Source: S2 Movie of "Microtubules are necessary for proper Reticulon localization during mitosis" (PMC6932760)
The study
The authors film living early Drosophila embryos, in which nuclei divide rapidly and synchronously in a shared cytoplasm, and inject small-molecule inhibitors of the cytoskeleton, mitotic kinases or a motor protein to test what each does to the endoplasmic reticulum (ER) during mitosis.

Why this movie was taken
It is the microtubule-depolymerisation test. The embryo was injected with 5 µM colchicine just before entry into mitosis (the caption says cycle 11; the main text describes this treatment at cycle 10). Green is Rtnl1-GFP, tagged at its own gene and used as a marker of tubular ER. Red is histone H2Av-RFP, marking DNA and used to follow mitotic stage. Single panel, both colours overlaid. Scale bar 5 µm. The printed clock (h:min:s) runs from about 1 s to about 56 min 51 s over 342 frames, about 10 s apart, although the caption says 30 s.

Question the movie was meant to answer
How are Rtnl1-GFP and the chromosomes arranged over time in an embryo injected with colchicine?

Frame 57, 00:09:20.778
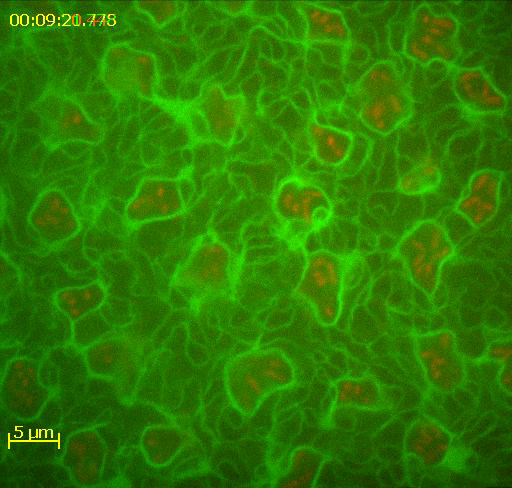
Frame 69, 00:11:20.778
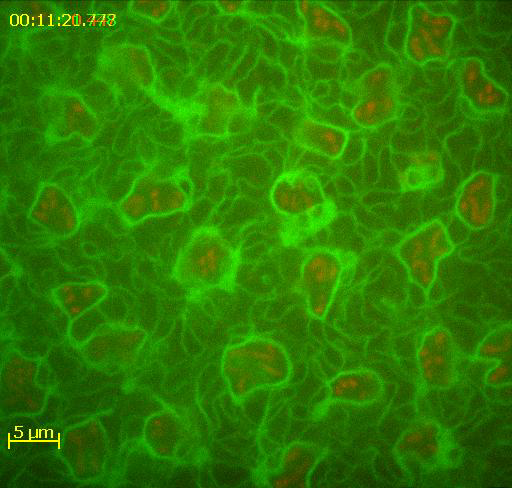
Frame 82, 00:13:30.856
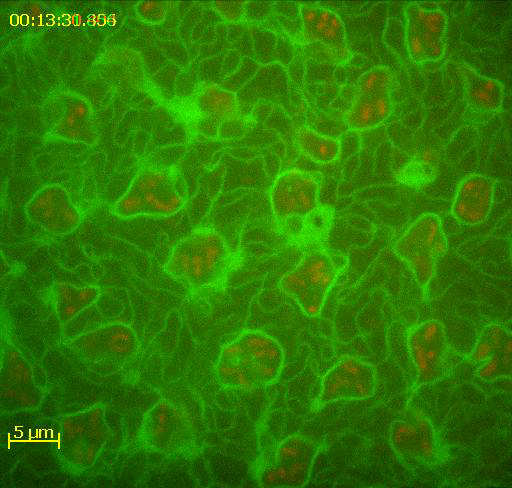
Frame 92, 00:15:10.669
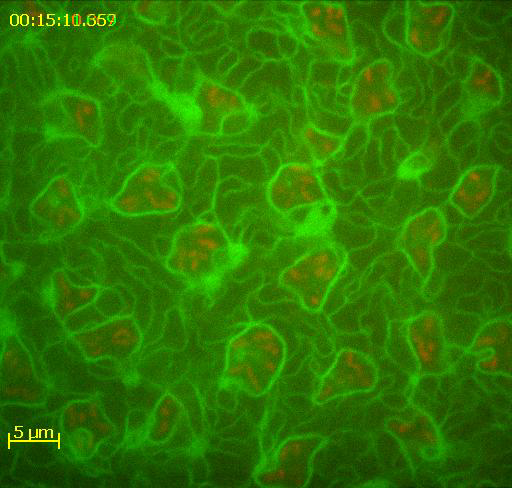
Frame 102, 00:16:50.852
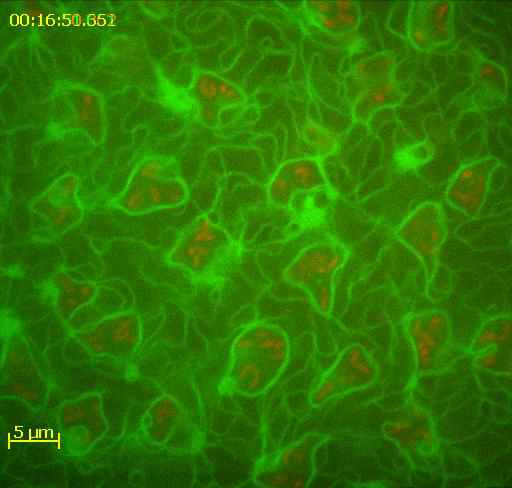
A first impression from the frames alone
Tubular ER changes from a branched mesh to long, winding, sparsely branched tubules during the mitotic hold. Seen: early frames show a dense Rtnl1 mesh with many junctions. By about 15-20 min, long meandering tubules with few branches dominate, with wide gaps between them. My earlier count put the fall in junctions per tubule length at about a quarter, mostly between 10 and 17 min, and artificial blur did not explain it. Established: junctions depend on tubule fusion (atlastin) and on pulling along microtubules. Inference: most of the change comes about 10 min after the nuclei have already buckled, so slow loss of fusion or prolonged mitotic kinase activity is likelier than immediate loss of microtubule tracks.

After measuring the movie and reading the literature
Arrested embryo's ER mesh thins into winding tubules
In one fly embryo held in mitosis by colchicine, the fine net of internal membrane between nuclei gradually opens over about half an hour into fewer, longer, winding tubes, a change the authors briefly note ("became tubular"), while a specific loss of branching beyond that thinning is not established.

Needed but impossible here: z-stacks, a second ER marker, an equally long arrest with microtubules intact, colchicine in interphase, and altered fusion or kinase activity. Mechanism is therefore untested, and all counts come from one embryo in one plane.

The cytoplasmic ER does change shape. In the first five minutes Rtnl1-GFP marks small closed polygons; from about 14 minutes it marks longer, winding, sometimes parallel tubules with wide gaps, in both fields enlarged. Junctions per 100 pixels of tubule fall from 3.95 to about 2.6 at 16 minutes and 1.9 at 34 minutes, in four of four quadrants.

Part of this is optical. Contrast fades throughout, also at nuclear rims, and early frames faded artificially lose junctions. Against that control nothing has changed by 8.5 minutes, about a fifth is gone at 12-16 minutes and a third by 32-34 minutes. Single frames give 7-17%, then 11-23% at 24-28 minutes. Eight of nine filter settings show a loss.

The meaning is weaker. Tubule length per area falls too, and junctions scale with its square, as in any mesh whose holes enlarge. At equal density, averaged frames show 22-27% fewer junctions in three of three bins, raw single frames in only one of three. "The mesh opens" is well supported; "branching is specifically lost" is not established.

On cause, delay is weak evidence: slow decay after fast track loss fits equally, and the authors' Fig 3B embryo is loose and tubular by 4-6 minutes. Fig 3C is better: with paclitaxel, long winding tubules also appear during arrest, though S3 Fig shows none clearly. In the ciliobrevin movie looped mitotic profiles revert to mesh on exit, a loose resemblance. These lean towards the prolonged mitotic state. Withdrawal into clumps is a strong rival: clump share rises five-fold by 15 minutes as cytoplasmic signal drops, but then stops while junctions keep falling.

The source already says inter-nuclear ER "became tubular" as arrest continued; Fig 6 plots intensity for 315 seconds, not network shape. Mitotic junction loss is known in Xenopus extracts, where tubules become sheets (PMC5021524). What is left as new is a one-embryo time course. No paper found measures junctions in arrested fly embryos, in a limited search. Interest is modest.

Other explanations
1. Coarsening by membrane withdrawal into nuclear-edge clumps, with no specific branching defect. For: clump share of green rises from 1.1% to 5.6% by 15 min and mean cytoplasmic signal above floor falls 46 to about 33 by 11-13 min, overlapping the steepest junction fall; junctions/length-squared stays about 0.5; Fig 6C shows cytoplasm Rtnl1 falling a little (about 0.08) in 5 min, in 3 of 3 embryos. Against: clump share stops rising at 15 min while junctions keep falling to 34 min; some settings show 13-27% fewer junctions at equal density. About 30%.
2. Loss of microtubule tracks with slow decay of the mesh. For: fits colchicine; a slow effect of fast track loss fits the delay, so timing does not exclude it. Against: similar tubules in paclitaxel. About 13%.
3. Image artefact (contrast, focus, depth drift) as the whole explanation. For: accounts for much of the raw fall; rim contrast also falls. Against: fading alone does not reproduce the fall in 8 of 9 settings, and the shape change is plain by eye. About 12%.
4. Rtnl1-driven fission outrunning atlastin fusion (PMC6876568): a possible mechanism within the leading explanation, untested.

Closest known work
Nearest: PMC6932760 (source, opened by keyword): same embryos, marker and drug; already states that inter-nuclear ER "became tubular" during colchicine arrest. Left as new: only a one-embryo time course and junction estimate.
PMC5021524 (opened): mitotic Xenopus extract has fewer three-way junctions, Lunapark mitotically phosphorylated; atlastin inhibition in mammalian cells gives long unbranched tubules. Same: mitotic junction loss. Differs: mitotic ER there becomes small sheets joined by short tubules, and its long unbranched tubules vanish with nocodazole.
PMC9671068 (opened): fly syncytial embryos arrested at metaphase by UbcH10 C114S; cytosolic atlastin disrupts ER at spindle poles only, centrosome-distal ER not significantly changed, which speaks somewhat against fusion loss opening the distal mesh. No junction measure in passages read.
PMC6876568 (opened): Drosophila Rtnl1 fission balanced by atlastin fusion; not mitotic embryos.
PMC4331435 (opened): Cyclin A drives ER relocation in fly embryos; no colchicine passage returned.
PMC8355327 (abstract only): measures ER tubule networks in Vero and MRC5 cells.

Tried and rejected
Contrast-scaled threshold: appears to follow noise late (junctions rise after frame 234), not used for late frames. Extra 1 px blur on faded early frames: does not reach late values at equal density. Faster early motion biasing averages: rejected, motion constant. Nuclear rim as internal focus reference: over-segmented and the rim itself clumps, so inconclusive, but its contrast falls too. Skeleton counts in S1 and S3: uninterpretable (S1 4.5-5.5 throughout); S3 used by eye only. First reader's "about a quarter, mostly 10-17 min": near the right size for that window with 3-frame averages, smaller in single frames, and the fall continues later. My earlier reading that S3 is comparable was narrowed: its mitotic profiles are looped and joined, not clearly long and unbranched.

